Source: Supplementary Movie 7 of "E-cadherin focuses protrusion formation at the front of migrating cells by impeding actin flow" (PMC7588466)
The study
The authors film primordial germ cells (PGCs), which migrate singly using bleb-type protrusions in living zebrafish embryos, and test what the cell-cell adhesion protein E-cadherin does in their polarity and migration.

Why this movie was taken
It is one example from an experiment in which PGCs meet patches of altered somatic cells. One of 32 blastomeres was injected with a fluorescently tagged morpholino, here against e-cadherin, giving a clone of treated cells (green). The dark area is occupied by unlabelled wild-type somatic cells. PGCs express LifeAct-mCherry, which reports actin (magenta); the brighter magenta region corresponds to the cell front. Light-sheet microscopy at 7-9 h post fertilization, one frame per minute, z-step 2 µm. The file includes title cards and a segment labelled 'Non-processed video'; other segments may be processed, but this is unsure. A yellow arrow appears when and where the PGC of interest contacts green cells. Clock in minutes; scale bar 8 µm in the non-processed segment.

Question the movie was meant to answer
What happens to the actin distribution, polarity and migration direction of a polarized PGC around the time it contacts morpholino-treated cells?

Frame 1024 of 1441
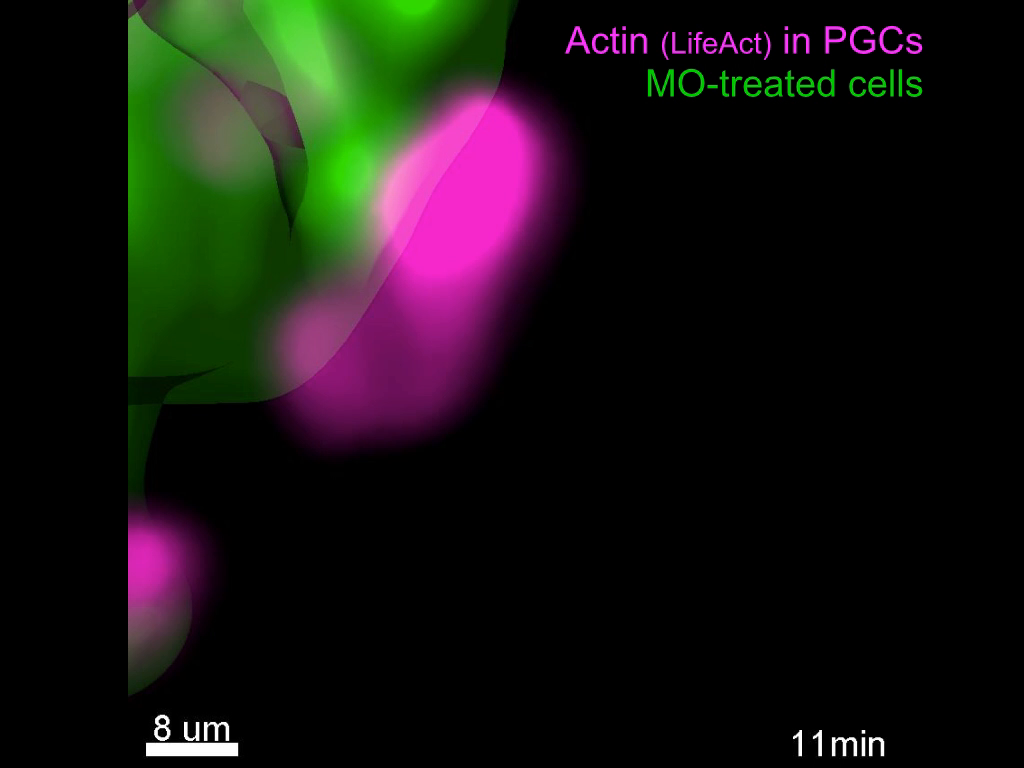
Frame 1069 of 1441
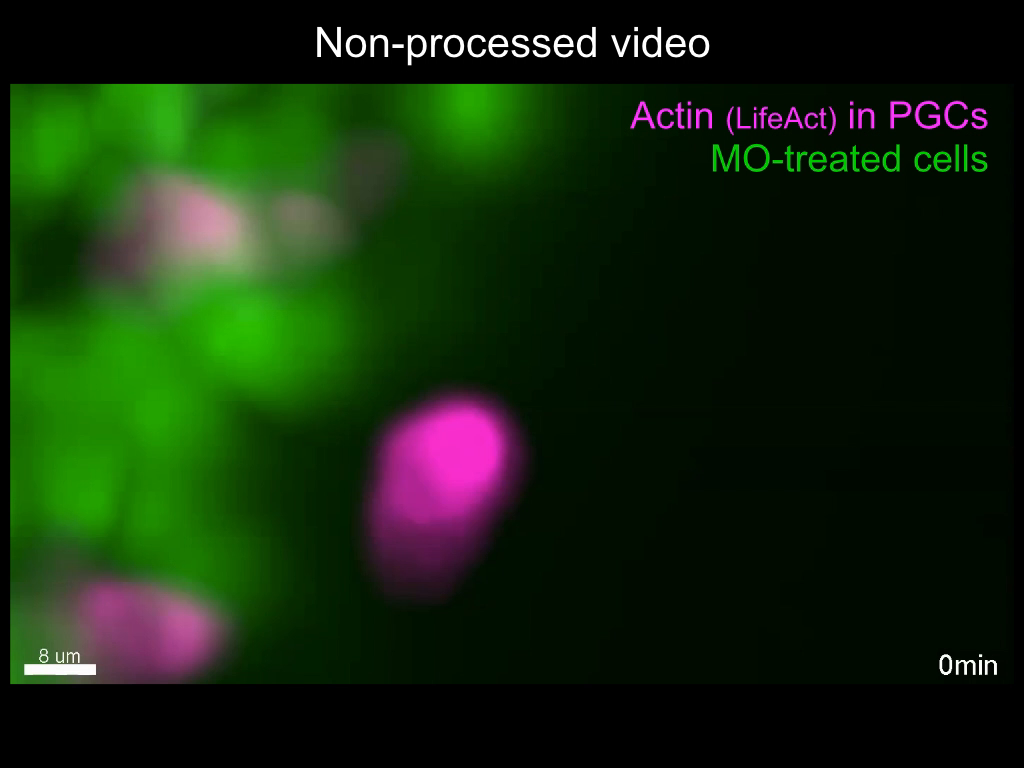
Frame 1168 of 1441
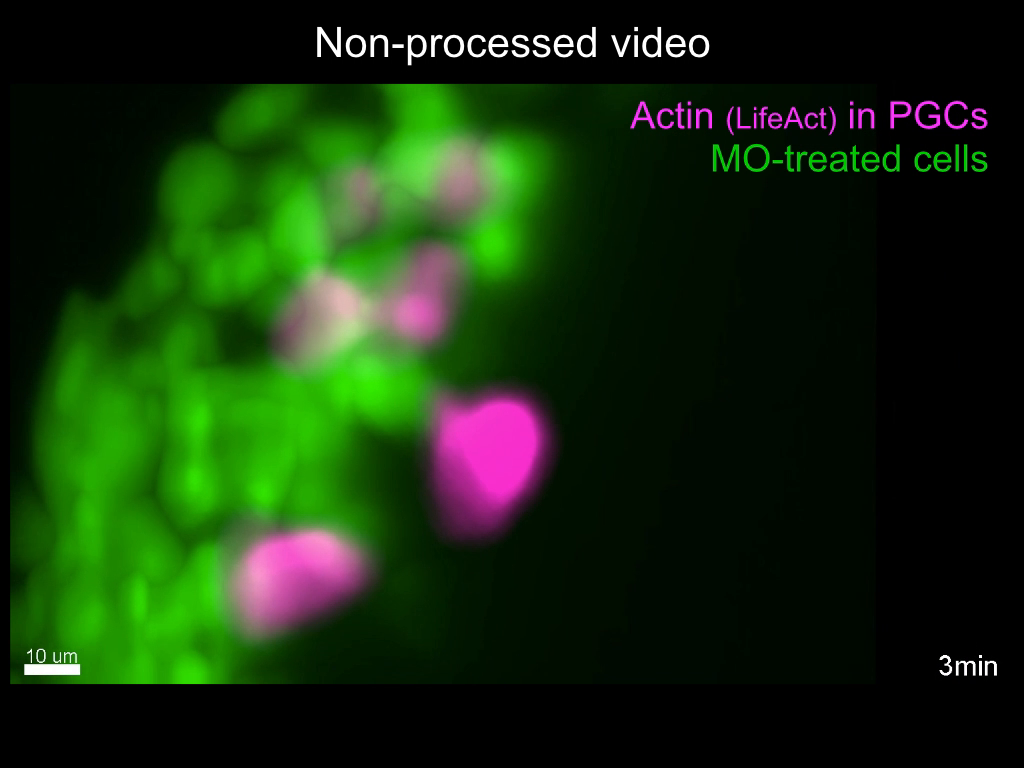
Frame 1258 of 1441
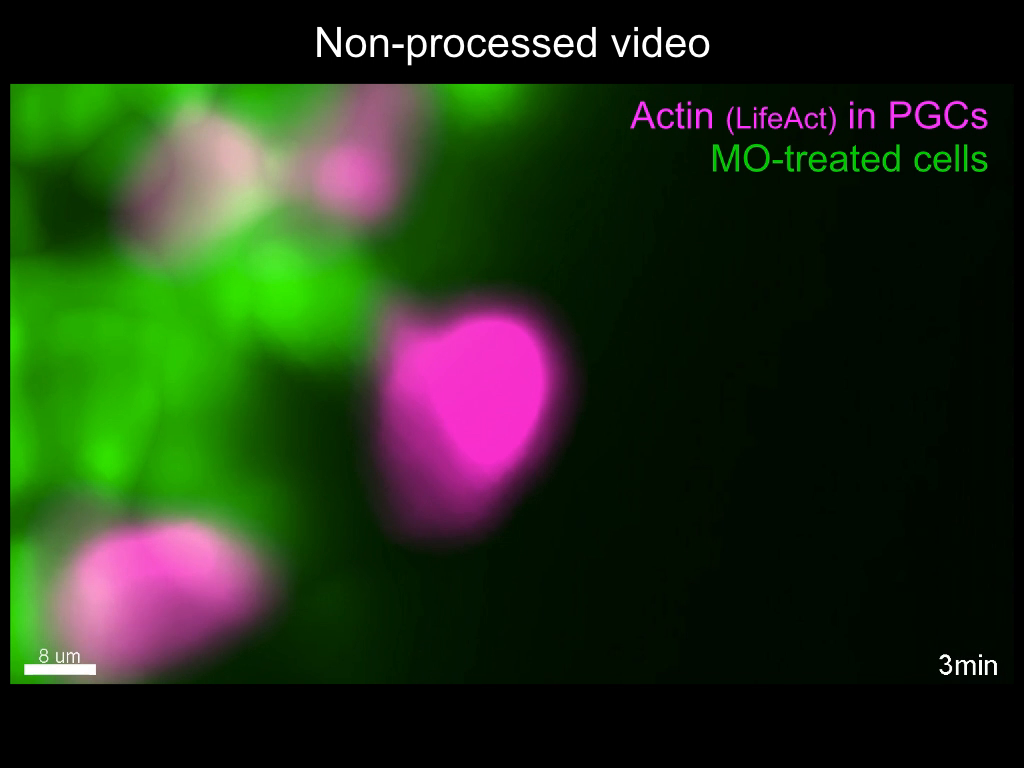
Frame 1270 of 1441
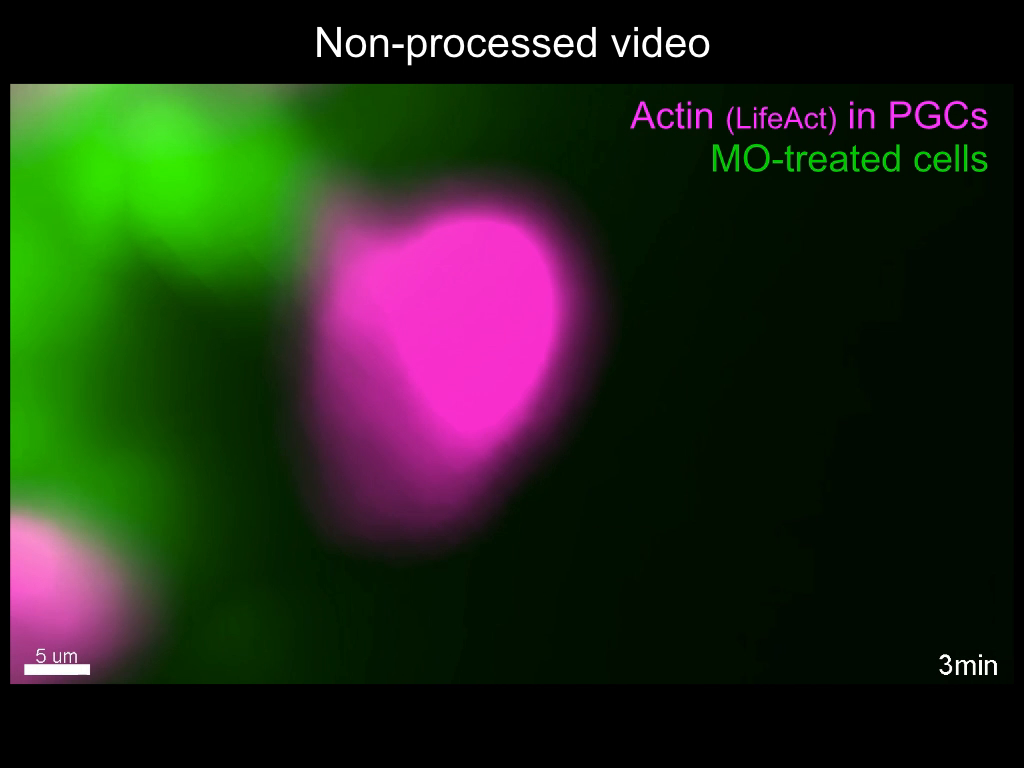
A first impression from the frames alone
The contact-side shoulder appears to become the anchored trailing end of the PGC. After contact the shoulder stays beside the same treated cell while the cell body passes it. By 9-11 min the clone-facing lobe of the rear sits at that treated cell, and in the processed view its LifeAct is slightly stronger than in the mid-body. From 10 to 11 min the front stretches ahead and this end hardly moves. If the shoulder and the later rear lobe are the same membrane, a side protrusion at the contact was converted into a pinned rear. This is unexpected, because the E-cadherin-poor side should hold least. Residual E-cadherin, another adhesion molecule or physical wedging could hold it. The 'No reaction' label describes the front and would miss such a change at the rear. Membrane identity between 4 and 9 min is inferred, because sampling is once per minute.

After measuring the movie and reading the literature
Germ cell's touching side becomes its back corner
In one zebrafish germ cell creeping past a patch of cells low in an adhesion protein, a bright bump that first touched the patch was later matched by a bright back corner in nearly the same place, but the movie cannot show that it is the same piece of the cell or that it was stuck there.

What is missing comes first. Whether the same membrane is followed, whether it is held by force, and whether any of this depends on E-cadherin cannot be tested here: the data are one image per minute, one cell, one contact, and no control-clone movie. Nor did I track the clone-free flank, which my own reading needs.

A zebrafish germ cell moved past a clone of E-cadherin-reduced cells and touched one with a bump on its side. The first reader proposed that this bump became an anchored tail.

The geometry is partly there. After correcting for clone motion, including a jump of about 3 µm between 7 and 8 minutes, a LifeAct-bright lobe lies within about 3 µm of one place at 4-6 and again at 9-11 minutes. It is brighter than the mid-body in display units and visible in both the rendered and non-processed views. Meanwhile the front advances 16.0 µm and the rear 8.5 µm.

Anchoring is not shown. At 7 minutes the bright spot lies 6.4 µm further back, as a stripe along the flank, then moves forward again. Either actin slid along the flank or one feature replaced another. From 6 to 10 minutes front and rear advance together (5.3 and 5.5 µm).

Some measurements favour holding. The cell lengthens by 7.5 µm overall; at a stricter threshold the rear lags at 6-9 minutes (2.5 against 4.3 µm); and the rear is still in the last interval while the front gains 4.1 µm. The movie ends there, so release or recoil is unseen. Contact after 3 minutes is only overlap in projection.

The plainest reading, at about 60%, is locomotion itself: a flank that does not slide past its neighbours becomes the back as the old tail is drawn up. This is inference. The paper's front-to-rear actin flow would suit the rearward shift. Embryos given this morpholino keep about half their E-cadherin, so some adhesion would not contradict the paper.

It does not repeat: 0 of 2 other clone movies. In Movie 8 the rear leaves treated cells, the projected gap reaching about 9 µm, but that cell had reversed; in Movie 9 polarity is lost.

The paper prints this cell in Fig. 5b, where shoulder and rear lobe are visible but unmentioned; it scores front polarity only. Germ cells making actin structures at side and back after touching a barrier are known. My searches found no report of a contact-side protrusion becoming an anchored germ-cell rear, but this single cell does not establish one. Interest is low.

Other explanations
A) Adhesive anchoring of the contact-side membrane (about 12%). For: lobe within about 3 µm at 6 of 8 time points; net lengthening 7.5 µm; rear still at 10-11 min; embryo-wide E-cadherin after this morpholino is still about half of control, so some adhesion would be unsurprising. Against: the peak leaves at 7-8 min; no lag at 6-10 min (threshold 60); release in Movie 8. No recoil or later release can be seen, as the movie ends. Cause untested.
B) Two separate features: the shoulder fades by 7 min and another flank or rear LifeAct patch moves forward to the same place (about 20%). For: jump to y 33.0 and return. Against: signal of about 157 persists at the old row at 7 min. One image per minute cannot exclude it.
C) Projection or rendering: the later lobe lies at another depth from the treated cell (about 8%). For: z-step 2 µm, reduced xy resolution, no rotation after 3 min. Against: the lobe itself is present in both rendered and non-processed segments, though both come from the same data.
Frame repetition and clone drift are real in this file; they were corrected for and do not create the lobe.

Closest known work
Nearest: PMC7588466 (opened, passages and figures): same cell, lobe visible in Fig. 5b but unremarked. Left as new: only the description of the rear and the 7 min shift, in one cell.
PMC4837475 (opened, passages): PGCs touching the gut barrier make minor actin structures at side and back, then flip polarity. Same: actin away from the front after contact. Differs: barrier tissue, later stage, polarity reverses.
PMC10110502 (opened, passages): PGCs meeting injected gel, scored by the actin-rich front; no rear anchoring in the passages returned.
PMC8260996 (opened, passages): review; rear enriched in contractility-enhancing molecules and linkers such as Ezrin, low adhesion; no contact-derived anchored rear in the passages.
PMC9473612 (opened, passages): Drosophila PGCs use retrograde cortical flow for propulsion; a similar flow could carry LifeAct rearward; another species, no clones.
PMC13273321 (opened, passages): model and fly test in which excess heterotypic adhesion makes detachment limiting; no side-to-rear conversion in the passages.
PMC10431918 (abstract opening only): neutrophil uropod detachment; a known kind of held rear, other cell and adhesion.

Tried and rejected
First segmentation merged the followed PGC with clone-side PGCs at 6 min; redone with those masked. Phase correlation gave near-zero clone shifts except 20.6 px at 7-8 min; replaced by template matching. The top-right template gave dy = 0.0 in every interval (probably fixed overlay text) and was dropped. Threshold 100 lost the rear at 10 min; it is kept only as a check, and it weakens the equal-advance result. The sideways outline was first taken as evidence of a stationary flank; withdrawn, since it does not measure motion along the path. Movies 1 and 6: rear corners or knobs occur in control-morpholino PGCs without clones, but the sequences last about 25-120 s, too short to test side-to-rear conversion. Rear positions at 0-3 min come from changing zoom and were not used. The clone-free flank was not tracked.

